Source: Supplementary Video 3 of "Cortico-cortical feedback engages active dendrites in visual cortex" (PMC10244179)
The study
The authors examine how feedback from a higher visual area (the lateromedial area, LM) acts on neurons in primary visual cortex (V1) of mice, by activating LM neurons with light while imaging V1.

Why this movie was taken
It is an example of an all-optical mapping experiment in a living Tlx3-cre mouse. Two distal apical tuft dendrites of one layer 5 pyramidal neuron in V1 are filmed by two-photon microscopy. The neuron expresses the calcium sensor GCaMP6s (shown in grey, brighter when calcium rises), in very few cells. LM neurons, outside the view, carry the excitatory opsin C1V1 and are photostimulated at a chosen target location for about 500 ms; a lightning symbol at top left marks each photostimulation. The magenta arrowhead points to one dendritic spine of interest. Ten single trials are shown, then an average of 25 trials. Acquired at 30 Hz, downsampled fourfold in time. No clock or scale bar is visible in the frames supplied; fields in these experiments were 80 to 150 µm wide.

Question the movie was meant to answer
Does the calcium signal in the marked spine or elsewhere in the dendrites change around photostimulation, where, and how consistently across trials?

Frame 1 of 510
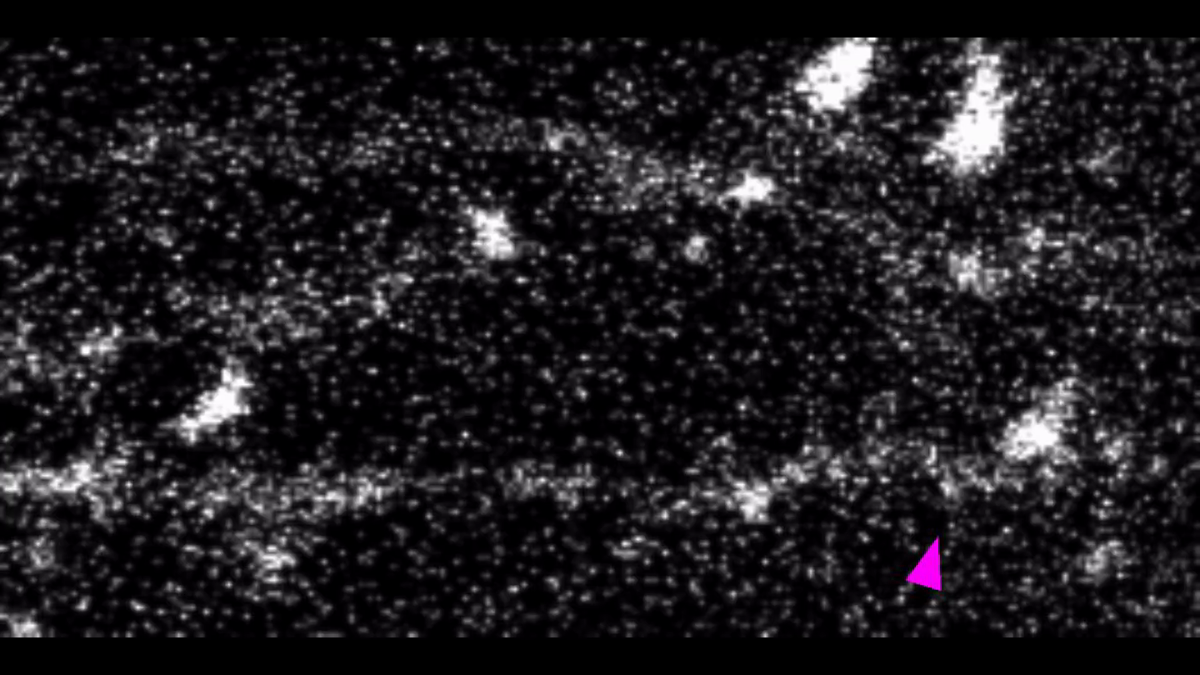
These are two tuft branches of one layer 5 pyramidal neuron in V1, the part of the cell that reaches up into the superficial cortex. There, its spines receive excitatory synapses, many of them from long-range axons, including feedback from higher areas such as LM. When glutamate reaches a spine, AMPA receptors depolarize it and NMDA receptors admit calcium, and the narrow neck largely confines that calcium to the spine head. A dendritic spike or a back-propagating action potential would instead raise calcium along the shaft and in many spines together, so the spatial pattern of GCaMP6s signal helps separate local synaptic input from regenerative activity. The experiment will drive LM cell bodies through C1V1 and ask whether the marked spine responds, alone or with its branch.

At the moment no photostimulation is marked, and the tuft appears to be near rest. Both shafts are only faint, patchy bands, which argues against a branch-wide calcium event. The marked spine, beside the lower dendrite, barely rises above the noise. Several compact spots are much brighter; they may be spines with spontaneous input, spines with high resting sensor signal, or other fluorescent structures. A single frame cannot distinguish these, but whether they fluctuate will.

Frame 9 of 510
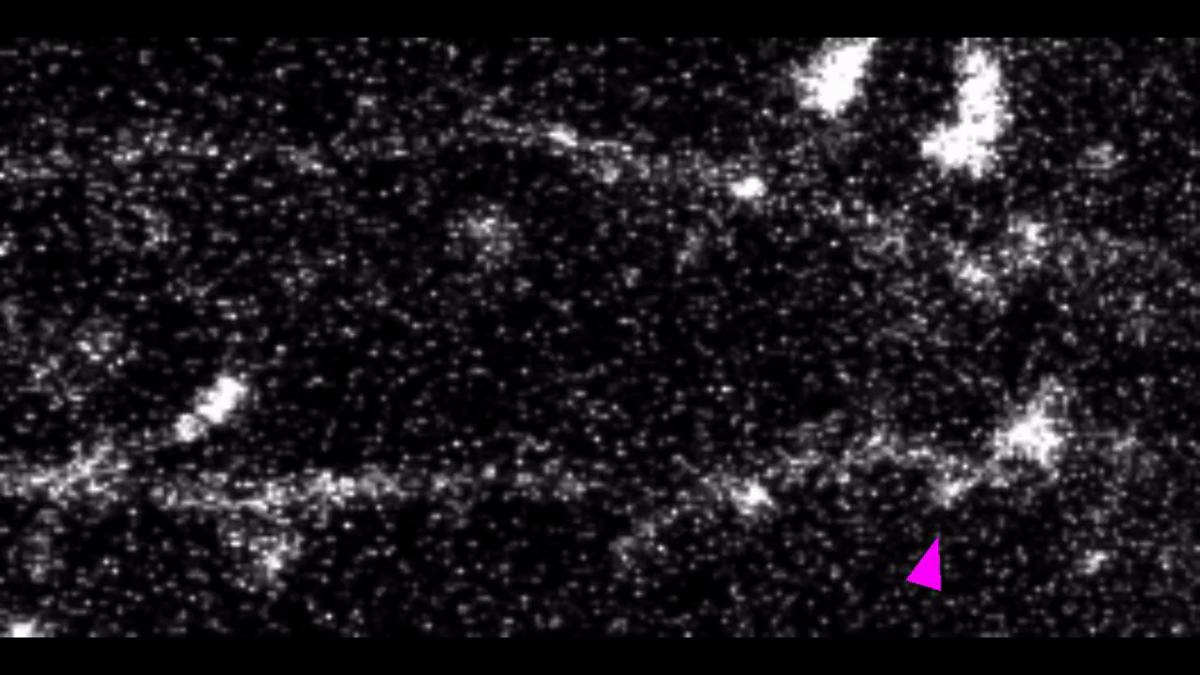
The tuft remains free of any branch-wide event, with no photostimulation marked, while a compact structure between the two branches loses much of its signal. It fades progressively over about a second (if each movie frame is one downsampled sample), together with a dim process that seems to lead toward it. That pace fits GCaMP6s releasing calcium after a transient that began before the movie. Because the process faded too, this is probably activity in a thin neurite, perhaps another cell's, rather than one isolated spine. A slight focus shift could also contribute, since the upper shaft now looks sharper.

The marked spine brightens by itself in the latest frames, to about twice its resting level. With no light on, this is probably a spontaneous synaptic input to the spine, so the site is not silent without LM drive. A compact spot on the same dendrite, near the marked spine, brightens first and is already dimming, so it too probably receives input of its own. The brightest structures hold steady and more likely reflect high resting sensor signal or other stable fluorescence. Neither shaft brightens along its length, giving no sign of a dendritic spike or back-propagating action potential.

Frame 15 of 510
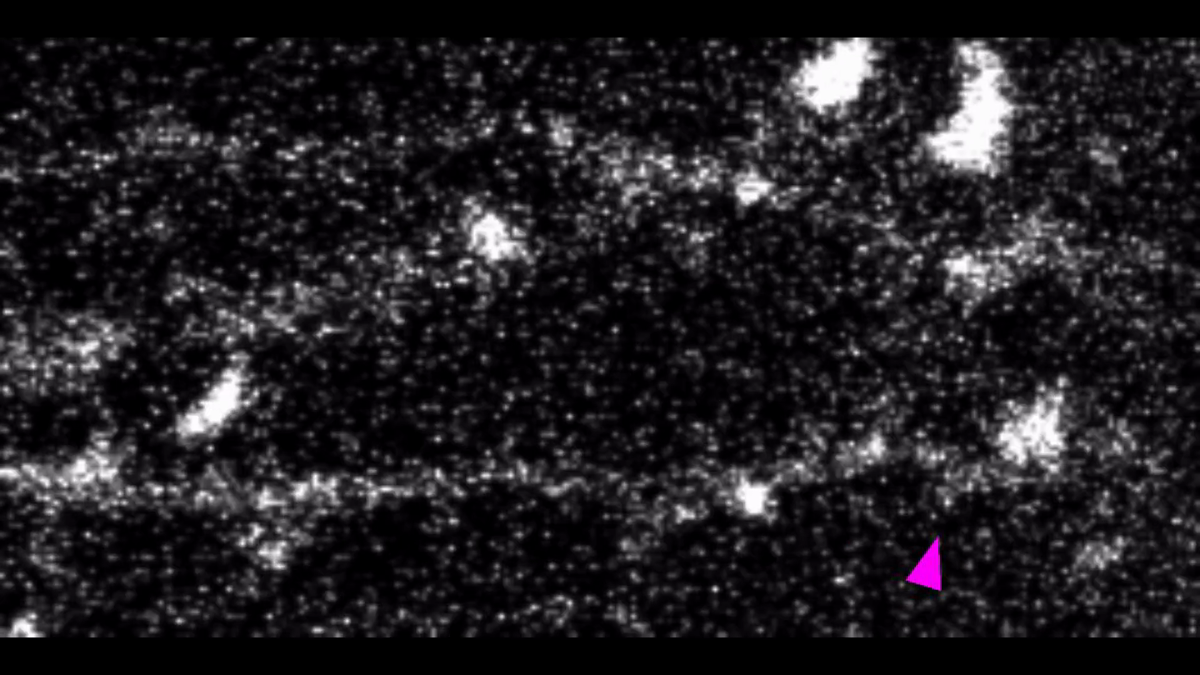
The thin neurite between the two branches brightens again with no photostimulation marked. Its swelling and the process leading to it rise within about a quarter of a second (at 7.5 frames per second), the swelling slightly ahead, and both then stay up for roughly half a second. A fast rise and slower persistence fit calcium entering during spontaneous spiking, with GCaMP6s holding the signal. Because the process lights up with the swelling, this is not input confined to one spine.

Axial brain movement is a stronger rival than before: the upper shaft looked sharp when the neurite was dim and becomes more diffuse as it returns. However, the swelling recovers while that shaft is still sharp, so movement probably does not explain everything.

Neither tuft branch brightens along its length, so there is no sign of regenerative activity. The marked spine's spontaneous transient ends here: it stays up for about three frames in all and is back at its resting level within the next quarter of a second. A small, brief, local rise is what one would expect from a weak input, and it sets a yardstick for any response to stimulation.

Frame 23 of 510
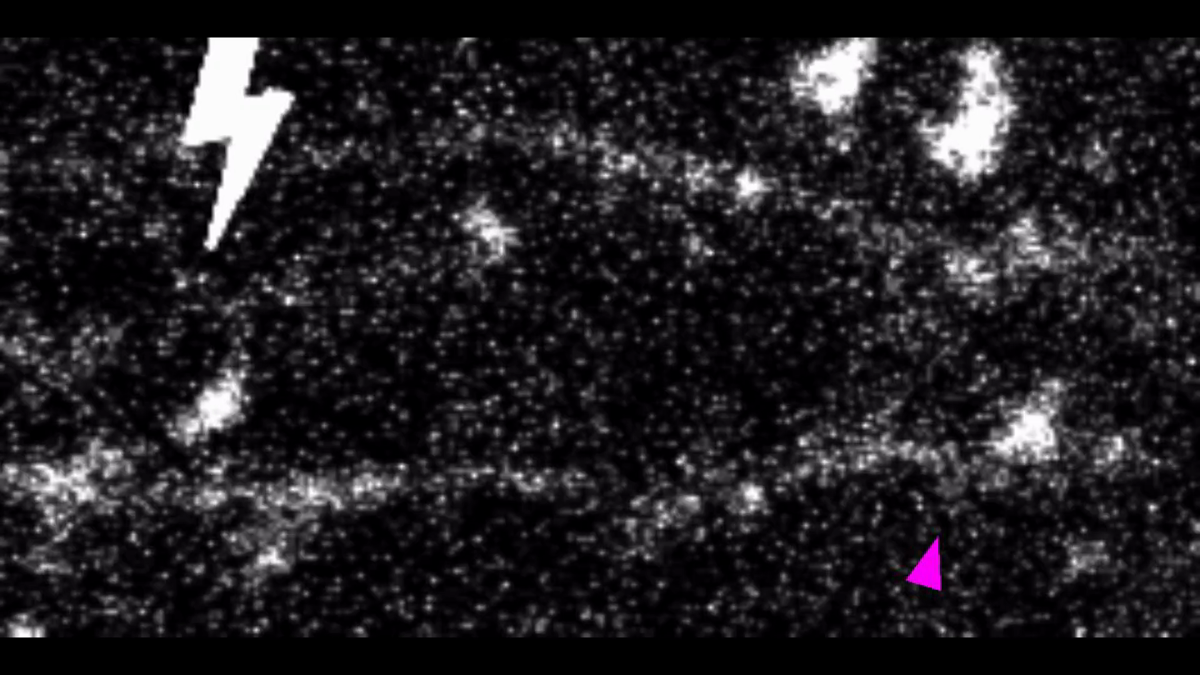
The first photostimulation has begun, so C1V1 should now be depolarizing LM cells outside the view, but the marked spine and its parent dendrite show no clear calcium rise yet. The light symbol has been on for at most about a third of a second. LM spikes should reach V1 within tens of milliseconds, but GCaMP6s takes a few hundred milliseconds to peak, so a response could still emerge.

Calcium elsewhere was already falling before the light. The thin neurite and its swelling fade over roughly a second, fitting decay of their spontaneous transient. The compact spot on the lower dendrite, near the marked spine, also dims while its shaft stays about the same. It is probably a neighbouring spine clearing its own local input. Focus drift remains possible, though the upper dendrite's bright spot holds steady. Because these declines precede stimulation, they cannot be attributed to LM activation.

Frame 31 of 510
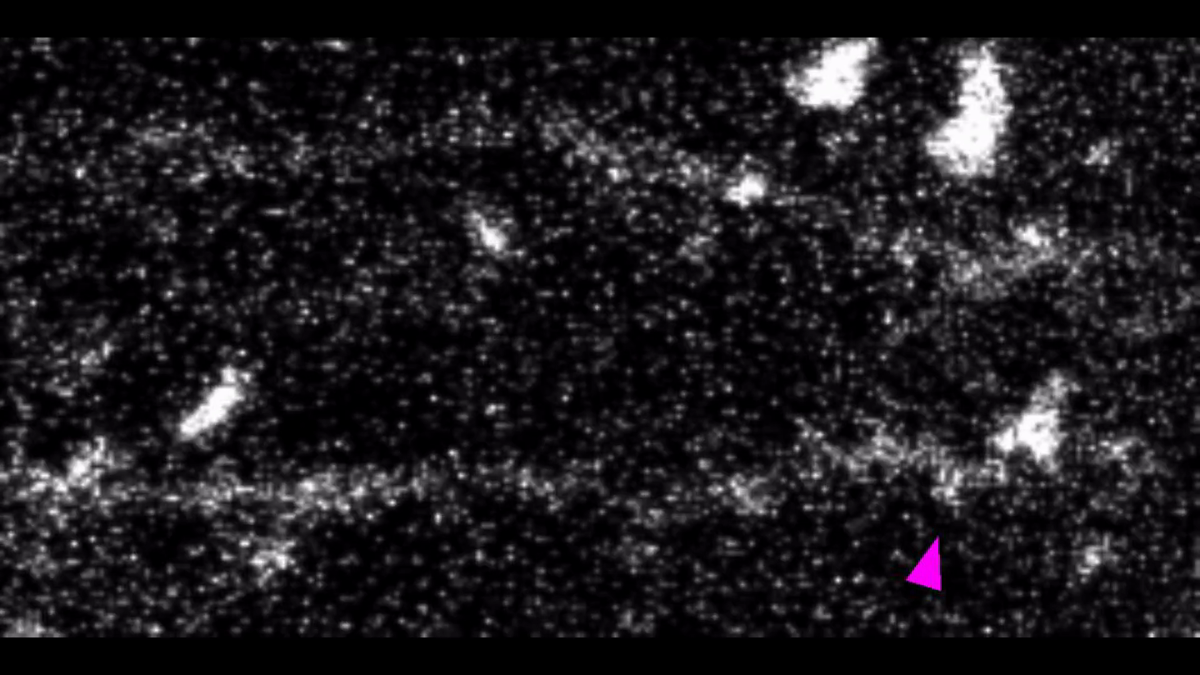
The marked spine now shows a strong calcium rise of its own, probably because glutamate released onto it opened NMDA receptors. It is barely visible early in the light period, becomes a distinct bright head within about a quarter of a second while the light symbol is still on, and is brightest as the symbol disappears, at nearly three times its resting level. It then fades over the next half second to a weak signal, as expected for a brief GCaMP6s transient. This is roughly twice the rise of its earlier spontaneous transient. The adjacent shaft does not rise with it, which argues against a dendritic spike or a back-propagating action potential, and the background barely changes, which argues against a light artifact.

The timing fits excitation driven by LM, either directly from LM axons or through other V1 neurons. Because this spine can also be active without light, one coincidence is not proof, and repetition across trials is the test. The thin neurite's swelling recovers modestly during the light and then dims again; it had been fluctuating by at least as much beforehand, so this cannot be credited to the stimulus.

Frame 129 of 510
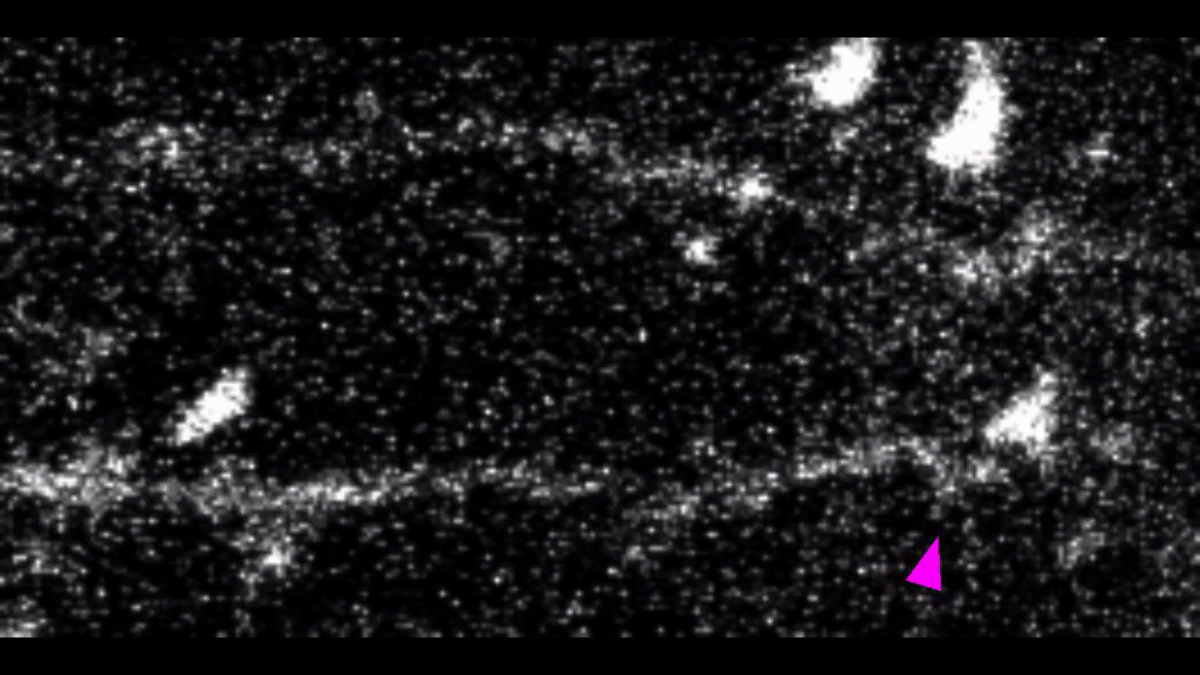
The marked spine answers all three photostimulations in this stretch, making a chance spontaneous input an unlikely explanation. Each time its head stays near baseline for about the first quarter to third of a second of light, is brightest as the symbol goes off, and fades over about a second, as expected for a brief glutamate-driven calcium entry read out by GCaMP6s. The parent shaft does not rise with any of the three. Repetition does not separate direct LM axons from a relay through other V1 neurons.

Between the second response and the third light, the whole visible tuft lights up. Both shafts brighten along their length within about a quarter of a second, to some one and a half times or more their resting level, then decay over about a second. This begins roughly two-thirds of a second before the light, so the stimulus did not cause it. Its spread over two branches fits back-propagating action potentials or a widespread dendritic event, the kind of tuft-wide transient that predominates in these neurons in other work (PMC6974354). The marked spine barely rises with it, yet responds at full size to the light that follows. Its stimulus-locked signal is therefore not a by-product of tuft-wide activity.

The thin neurite is strongly active before the second light and again just after it, then mostly quiet around the third and fourth lights. Its timing relative to LM activation is inconsistent, so the activity is probably spontaneous.

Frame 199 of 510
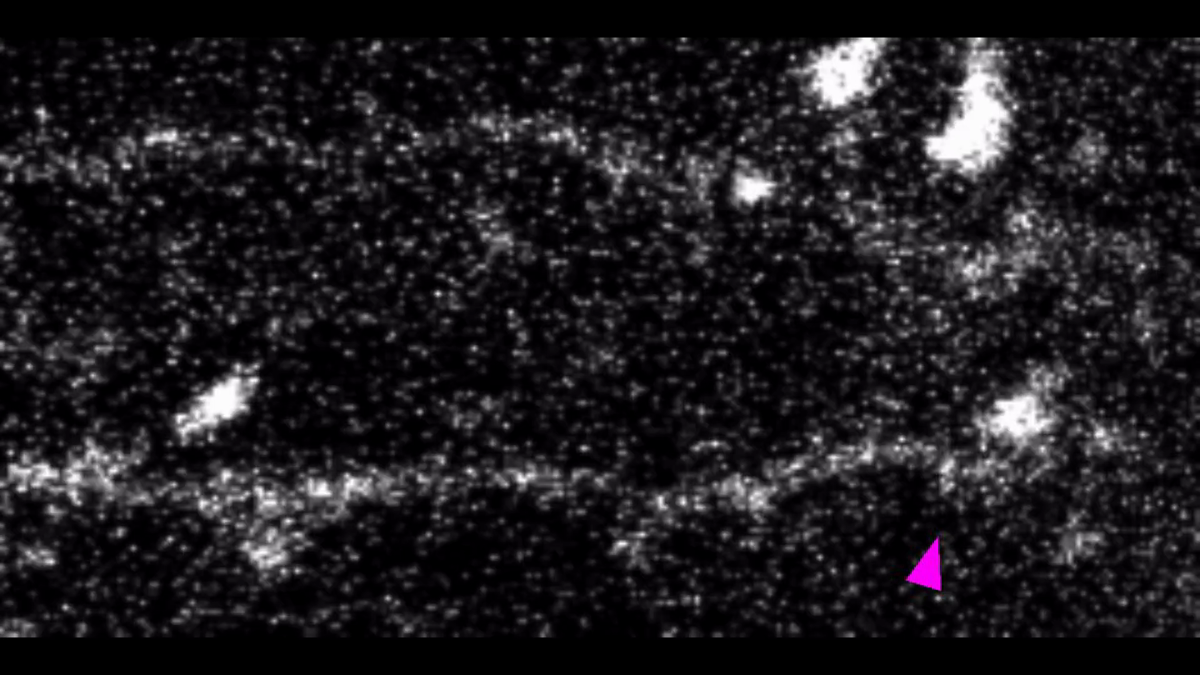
The marked spine stays at its resting level for some six seconds with no light marked, a stretch longer than the usual gap between stimulations, and responds again as soon as the light returns. That contrast is further evidence that LM photostimulation reliably recruits an excitatory input there. Its head shows no clear rise when the light symbol is first seen, is bright about half a second later while the symbol is still on, then weakens over roughly another second. The parent shaft does not rise with it, so the calcium entry, probably through NMDA receptors, again stays below a branch-wide event.

The neurite's swelling also brightens this time. It peaks about 0.4 s after the spine is first seen bright and decays over some two seconds. LM-driven network activity could contribute, since a rise also followed the second stimulation, but its failure to follow the other lights still favours spontaneous firing.

Nearly two seconds after the marked spine brightens, another spot on the lower dendrite flares and fades within about a second. This is probably spontaneous input to a neighbouring spine, showing that coincidental local events occur. A diffuse streak between the branches precedes the light, so stimulation did not cause it.

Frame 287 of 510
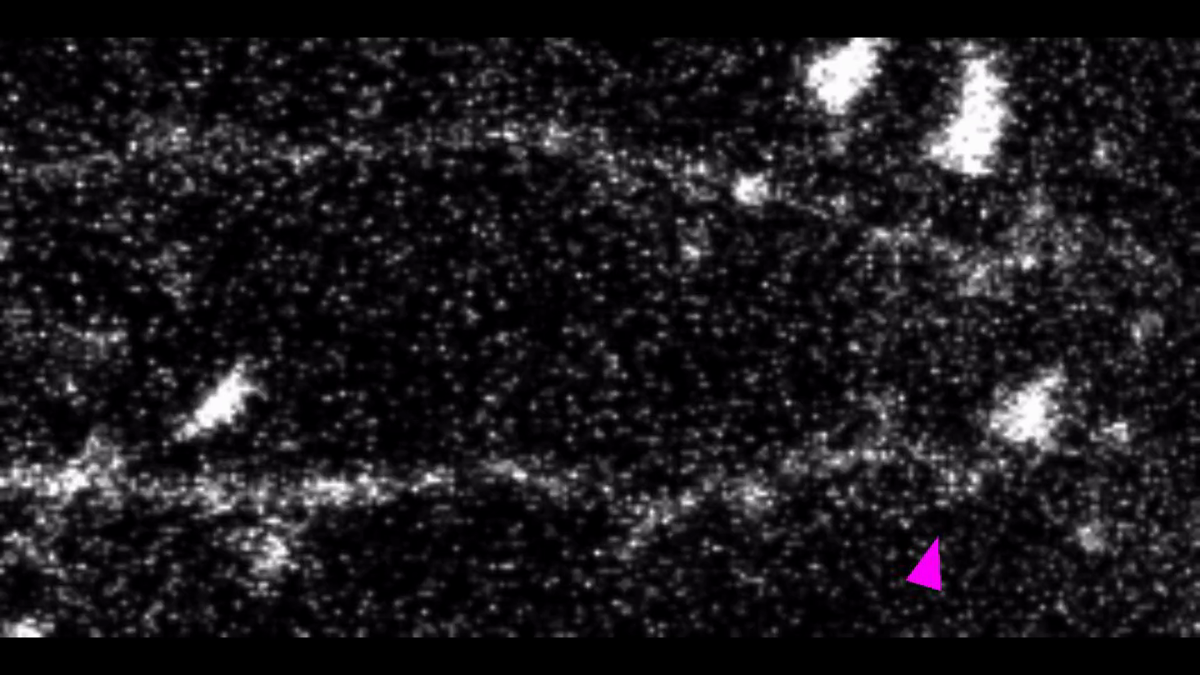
The marked spine responds to all three photostimulations here, but not equally. The first two drive full-sized transients, several times the noise, that peak as the light ends and fade over about a second. The third rises at the same delay and lasts about as long, yet reaches only about half the height; it is still well clear of the resting fluctuations. Its unchanged timing suggests a smaller dose of the same input: probabilistic glutamate release or fewer LM spikes could each produce it. A focus shift is less likely, because the neighbouring shaft keeps its brightness, but cannot be excluded for so small a structure. Neither shaft rises along its length in any of the three trials.

Between the first two lights, well over a second after the first has ended, a spot just beneath the upper dendrite flares and decays over about two seconds. This is probably spontaneous input to another spine, since it does not recur at that delay in other trials.

A compact structure at the edge of the field, below the lower dendrite, starts to brighten as the third light comes on, peaks about a second later and decays over the following one to two seconds. It did not follow the two previous lights in this way, so one trial cannot tie it to LM.

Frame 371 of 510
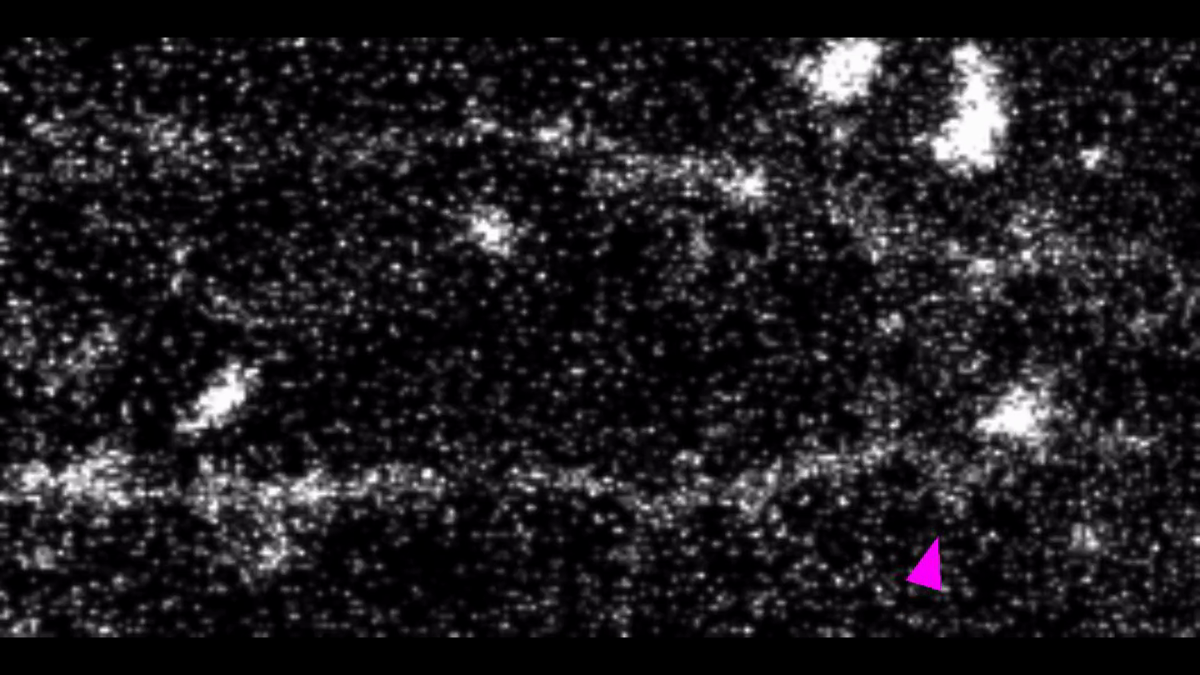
The marked spine gives two more full-sized responses, to the last two photostimulations, again confined to its head and peaking as each light ends. That makes a local transient on every one of the ten stimulations, while the shafts stay flat after each. A synaptic input recruited by LM activation this regularly is far beyond what the spine's rare spontaneous activity could supply. It then returns to rest and stays there for the remaining several seconds without light.

In that light-free period, starting nearly three seconds after the last symbol, the thin neurite between the two tuft branches becomes active, which strengthens the case that it fires spontaneously. Its swelling brightens weakly, is bright a fraction of a second later as the dim process leading to it also appears, weakens, recovers about a second later and fades again. This two-peaked course fits two bouts of spiking, each admitting calcium that GCaMP6s reports slowly. The shared rise suggests that calcium enters along the neurite, possibly an axon with a bouton, rather than at a single synapse; focus shift may add to the flicker. The neurite's activity evokes no detectable calcium response in the marked spine.

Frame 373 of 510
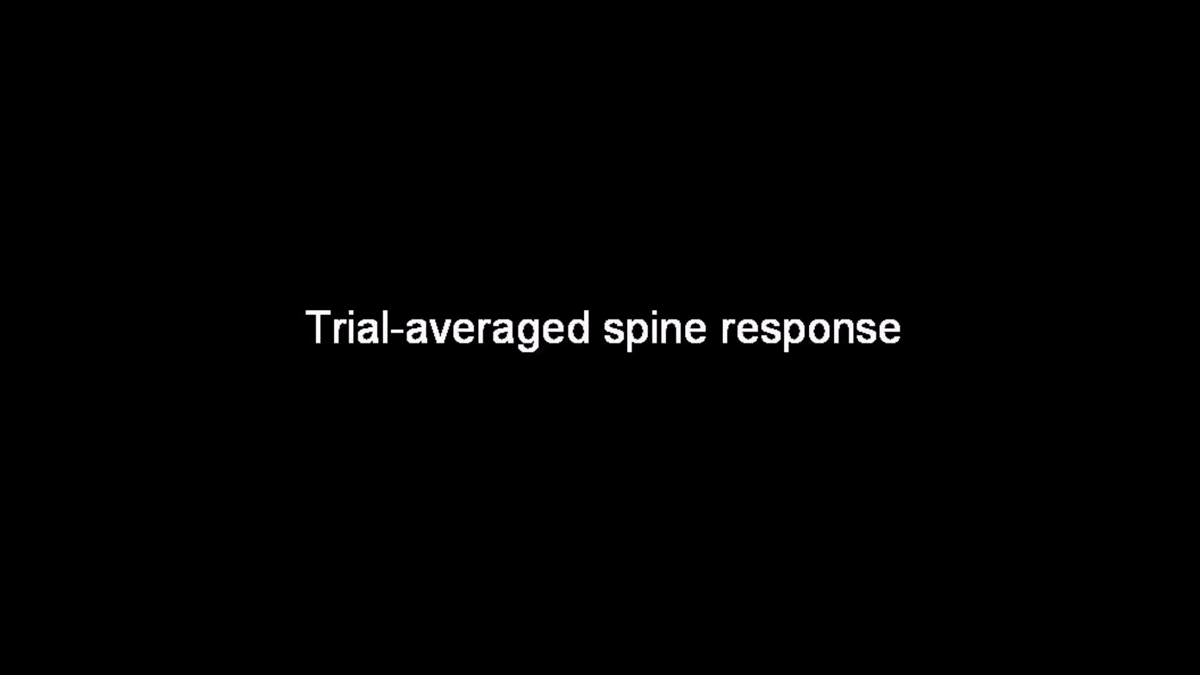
No new activity can be read here: the single trials end with the marked spine near baseline and neither shaft bright along its length, and a title then introduces the trial-averaged response.

The average of 25 trials asks which calcium signals are tied to LM activation. Aligning trials to the light should preserve a spine response that recurs with similar timing, while spontaneous firing in the thin neurite, the tuft-wide event seen once before a light, and chance input to neighbouring spines should largely average out. Independent noise should fall about fivefold, so a small but consistent shaft signal, too weak to see in one trial, could also emerge.

Averaging will hide the variability between trials, including the one response of about half size. It also cannot by itself separate direct LM synapses from a relay through other V1 neurons.

